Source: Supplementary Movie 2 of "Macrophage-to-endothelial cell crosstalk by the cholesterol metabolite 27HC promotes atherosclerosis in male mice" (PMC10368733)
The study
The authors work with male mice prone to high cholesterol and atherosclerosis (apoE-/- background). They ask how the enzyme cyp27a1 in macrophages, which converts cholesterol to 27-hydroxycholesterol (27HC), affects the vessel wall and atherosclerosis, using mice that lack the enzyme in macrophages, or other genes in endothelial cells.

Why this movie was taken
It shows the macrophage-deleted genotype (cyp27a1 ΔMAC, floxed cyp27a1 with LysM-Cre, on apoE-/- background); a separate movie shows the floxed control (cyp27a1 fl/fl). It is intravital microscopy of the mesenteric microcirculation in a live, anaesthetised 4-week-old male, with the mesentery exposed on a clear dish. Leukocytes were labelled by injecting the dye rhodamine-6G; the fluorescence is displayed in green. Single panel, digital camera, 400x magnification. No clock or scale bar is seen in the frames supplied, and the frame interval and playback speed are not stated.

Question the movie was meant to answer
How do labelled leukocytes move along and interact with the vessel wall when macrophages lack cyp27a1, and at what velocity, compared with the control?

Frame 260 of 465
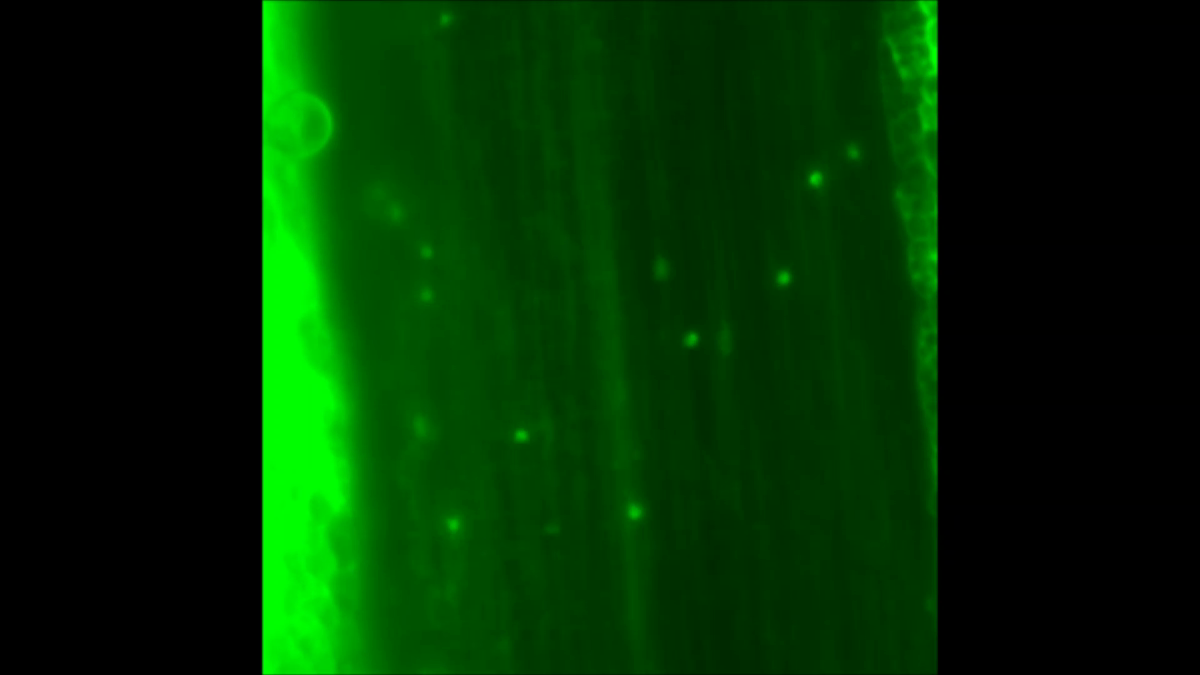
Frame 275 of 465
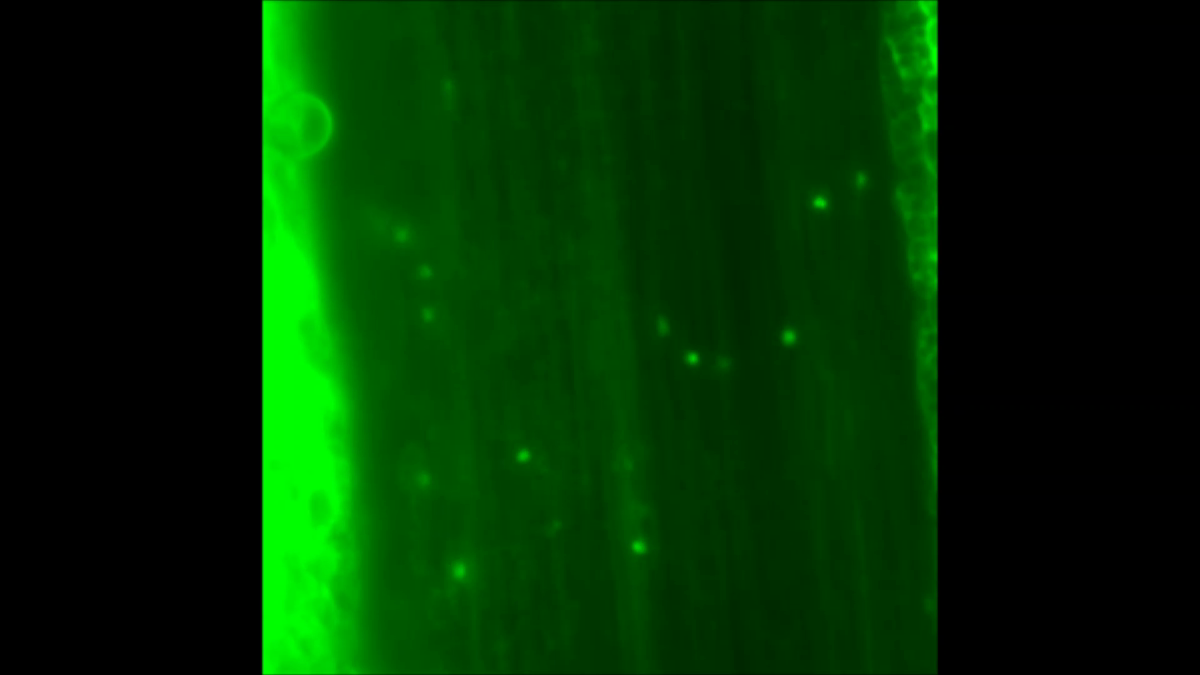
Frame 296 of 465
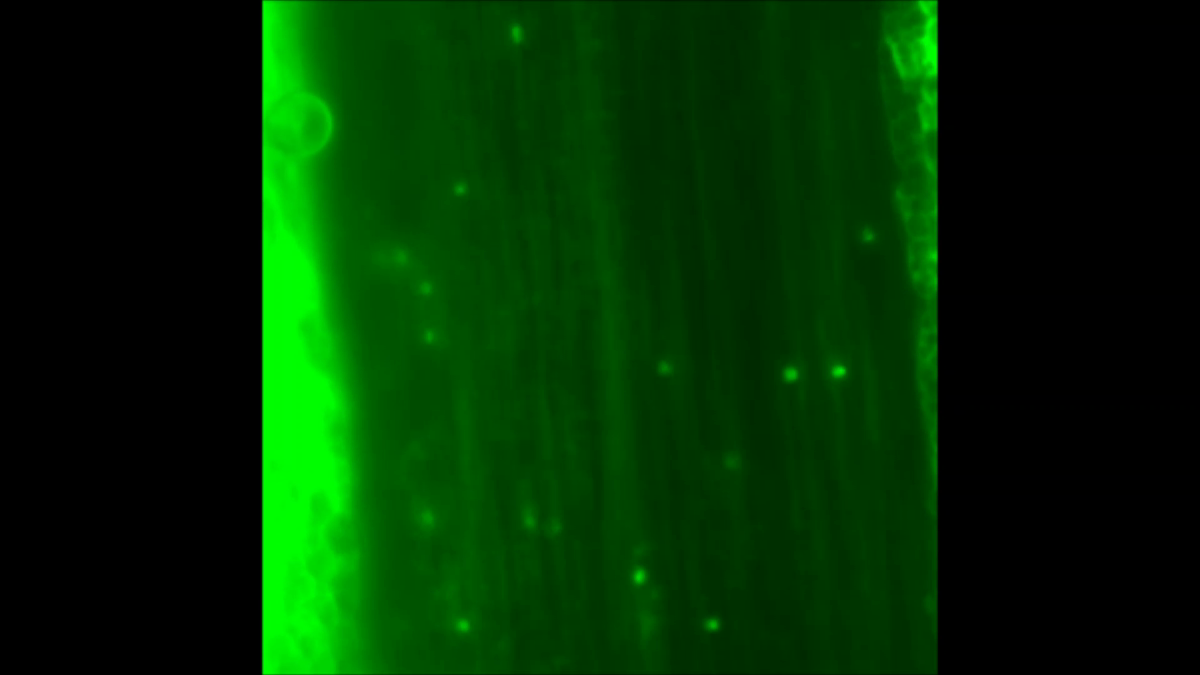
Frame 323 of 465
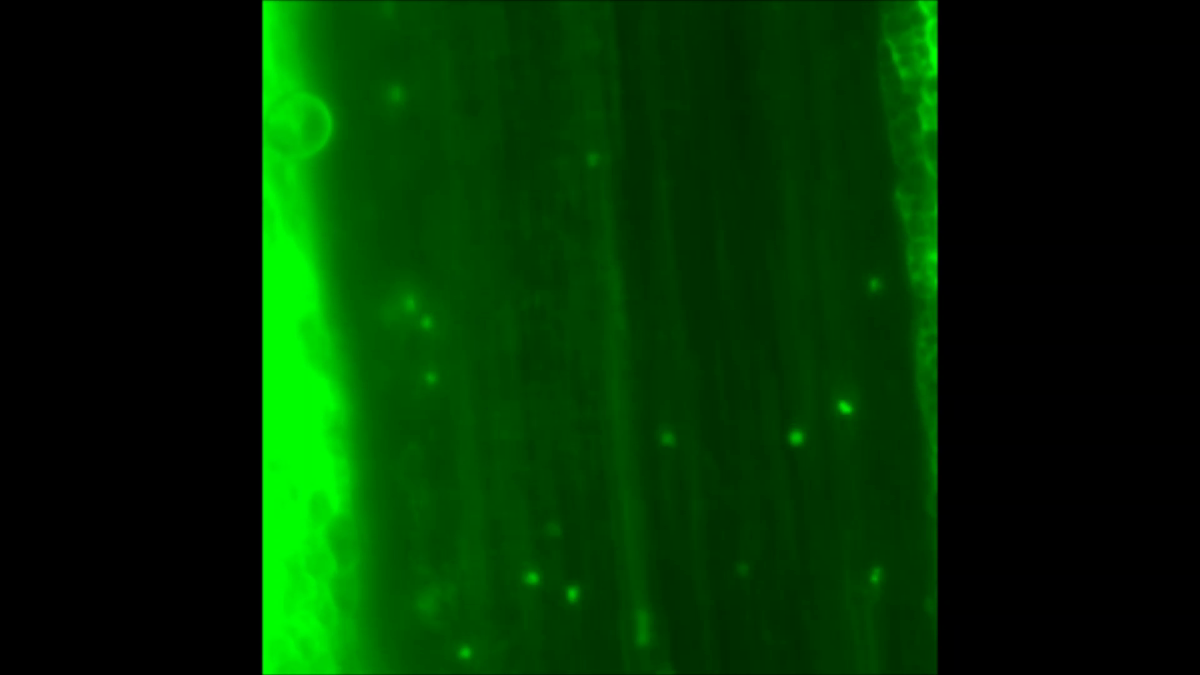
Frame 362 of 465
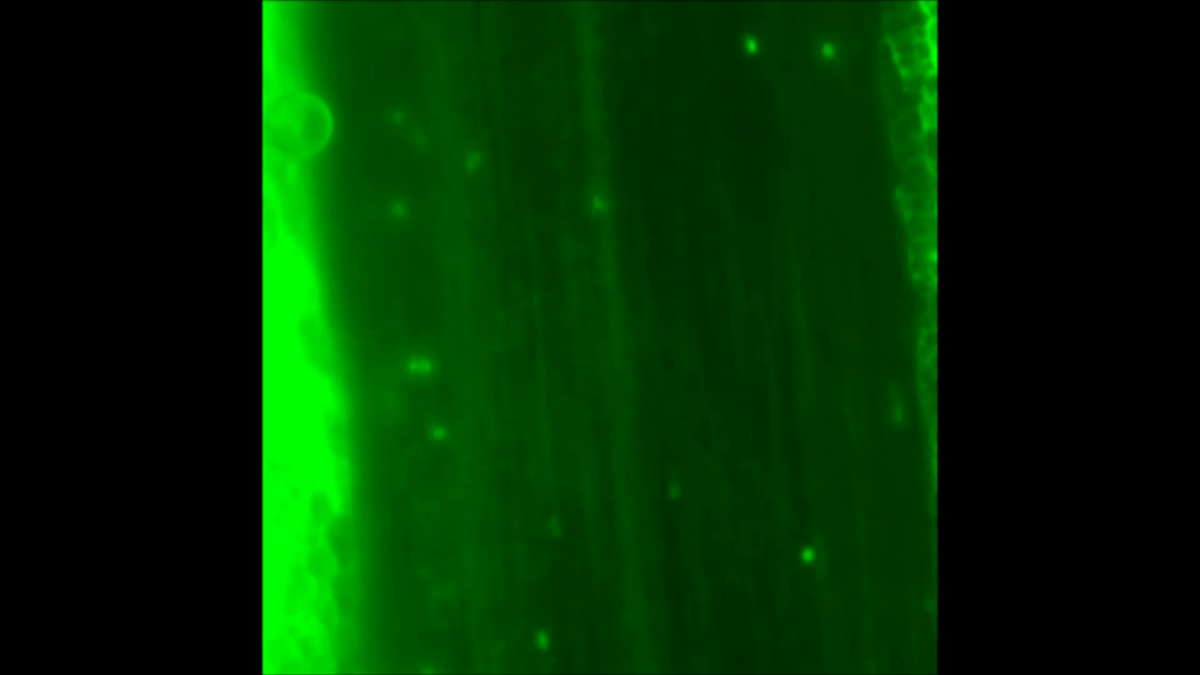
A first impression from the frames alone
A released leukocyte flies about twenty diameters and is caught again in the same lane. Seen: a compact leukocyte near the upstream edge (292-296) becomes streaks that join end to end, is stretched far downstream at 305, then is compact again beside another roller by 318-323. Its sideways shift matches the tilt of the vessel axis, so it did not visibly leave its flow line. Known: free cells in a venule are jostled sideways by erythrocytes. Inference: the cell probably skipped within the near-wall layer, primed for recapture, and did not return to the core stream. If skips are common, mean velocity mixes slow rolling with near-wall flight, and a genotype could change either one alone. Similar same-lane disappearances and reappearances occur around 278-292 and 397-411, with less certain identity.

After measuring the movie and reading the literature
Rolling white cell lets go and is recaught
One white blood cell rolling along a mouse vein appears to let go, fly downstream along its own lane and be caught again, twice in a row, and similar hops occur in a control animal.

Untested first: depth, molecular cause, recapture chance per release, and any genotype difference. None can be settled with these single-plane movies of one vessel each.

What is seen is one leukocyte that makes two flights. The file shows each exposure three times, so frames 296, 299, 302, 305, 308, 311 and 314 are consecutive exposures. The cell rolls to y=47, leaves one streak to about 195 and another from there to 334, and is compact at 354 by frame 305. It rolls slowly to 373, then reappears compact at 561 in frame 314. The first reader merged these into one flight and took 305 as still stretched.

Identity is strong for the first flight and less so for the second. The streaks abut, the endpoints lie within 2.5 px of the fitted rolling direction, and the streak is as narrow as the resting cell. The first streak's summed fluorescence, 18.4 thousand units, is far above empty-lane values. The second exposure's 14.1 thousand equals one of eleven empty-lane values (13.9), and the flight-2 streak is faint, so brightness does not settle those steps.

In the whole movie, 8 long end-and-restart pairs occur against 0.85 expected. Inspection trims this: two are confusions, one a tracker break, one has only a faint streak. Four of six short-gap pairs have a joining streak against 0.3 expected: four flights by three cells, two of them this cell's.

Staying near the wall is a fair inference from the steady focus and quick recapture, at about 75%. My attempt to measure core flow failed. 'Primed for recapture' and jostling by erythrocytes are untested.

Hops do not need the knockout. One clean hop is visible among six strips from the floxed control, and two among six from movie 6. Automatic counts also exceed expectation in movies 1, 5 and 6, but many inspected pairs are messy, and without the streak test the dense movies do not exceed chance.

For this cell, flights raise the mean from 11 to 42 px per exposure. The paper plots one mean velocity per group (Fig. 1t) and the Methods passage read gives no rule for flights. Whether they entered that mean is unknown.

The nearest opened paper, PMC4928115, shows forward jumps when tethers break in a flow chamber. What remains new is a measured in vivo example, of a kind I consider ordinary but did not verify in an opened in vivo paper.

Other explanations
1. A different cell reappears in the same lane. Against: abutting streaks, endpoint alignment, time-shift null. For: the 302 brightness null of 13.9 k, faint flight-2 streak, no marker of identity. About 8% flight 1, 15% flight 2. 2. Splice or display artefact: neighbours move steadily, repeats understood, drift below 1 px. About 1%. 3. Excursion into faster core flow and return: no broadening seen, but depth unmeasured and the core-speed attempt failed. About 20%. 4. Tether break while still held: published tethers 2-30 um and jumps about 2 um; the flights are about 28 and 18 spot widths, so unlikely, though scale is uncalibrated. About 4%; it may explain the 30-50 px jumps in a check. 5. Consequence of losing macrophage cyp27a1: a hop in the control shows it is not required. Automatic counts, 4 per 2204 against 8 per 15108 cell-exposures, come from one vessel each with different crowding and contain false pairs, so they do not test a genotype difference.

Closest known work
Nearest opened: PMC4928115 (passages): mouse neutrophils rolling on P-selectin in a flow chamber jump forward when a tether breaks (displacement 1.7 times the next frame, n=22), with one very large jump when several break. Same: abrupt advance then rolling. Differs: in vitro, and no flight of many diameters with recapture in the passages read. PMC8230032 (passages): review; jumps about 2 um. Searched inside without relevant match: PMC7548125, PMC3102115. Not opened, abstracts only: PMC2740820, PMC4208634 on margination by red cells. Left as new: only an in vivo example with endpoints, speed and two successive recaptures. Detachment and re-tethering of rollers is recalled as standard knowledge, not verified in an opened in vivo paper.

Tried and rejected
First tracking run gave no output; rerun by movie. Lane deviation below 2.7 px is partly circular, because the lane was drawn through the event; replaced by deviation from the fitted rolling direction. Reader's 278-292 event: the strip I cut shows a cell that keeps rolling. Reader's 397-411 event: same-lane end and restart at 401-407, streak score 2.5, below the 3.8 threshold. Unbridged pairs do not exceed chance in dense movies: movie 1 52 against mean 36, maximum 61; movie 4 7 against 4.7, maximum 11. Most bridged pairs inspected in movies 1 and 6 were messy, with neighbours or wrong endpoints. Core-flow speed not obtained. Not measured: recapture chance per release, depth, absolute speed (no scale or clock).

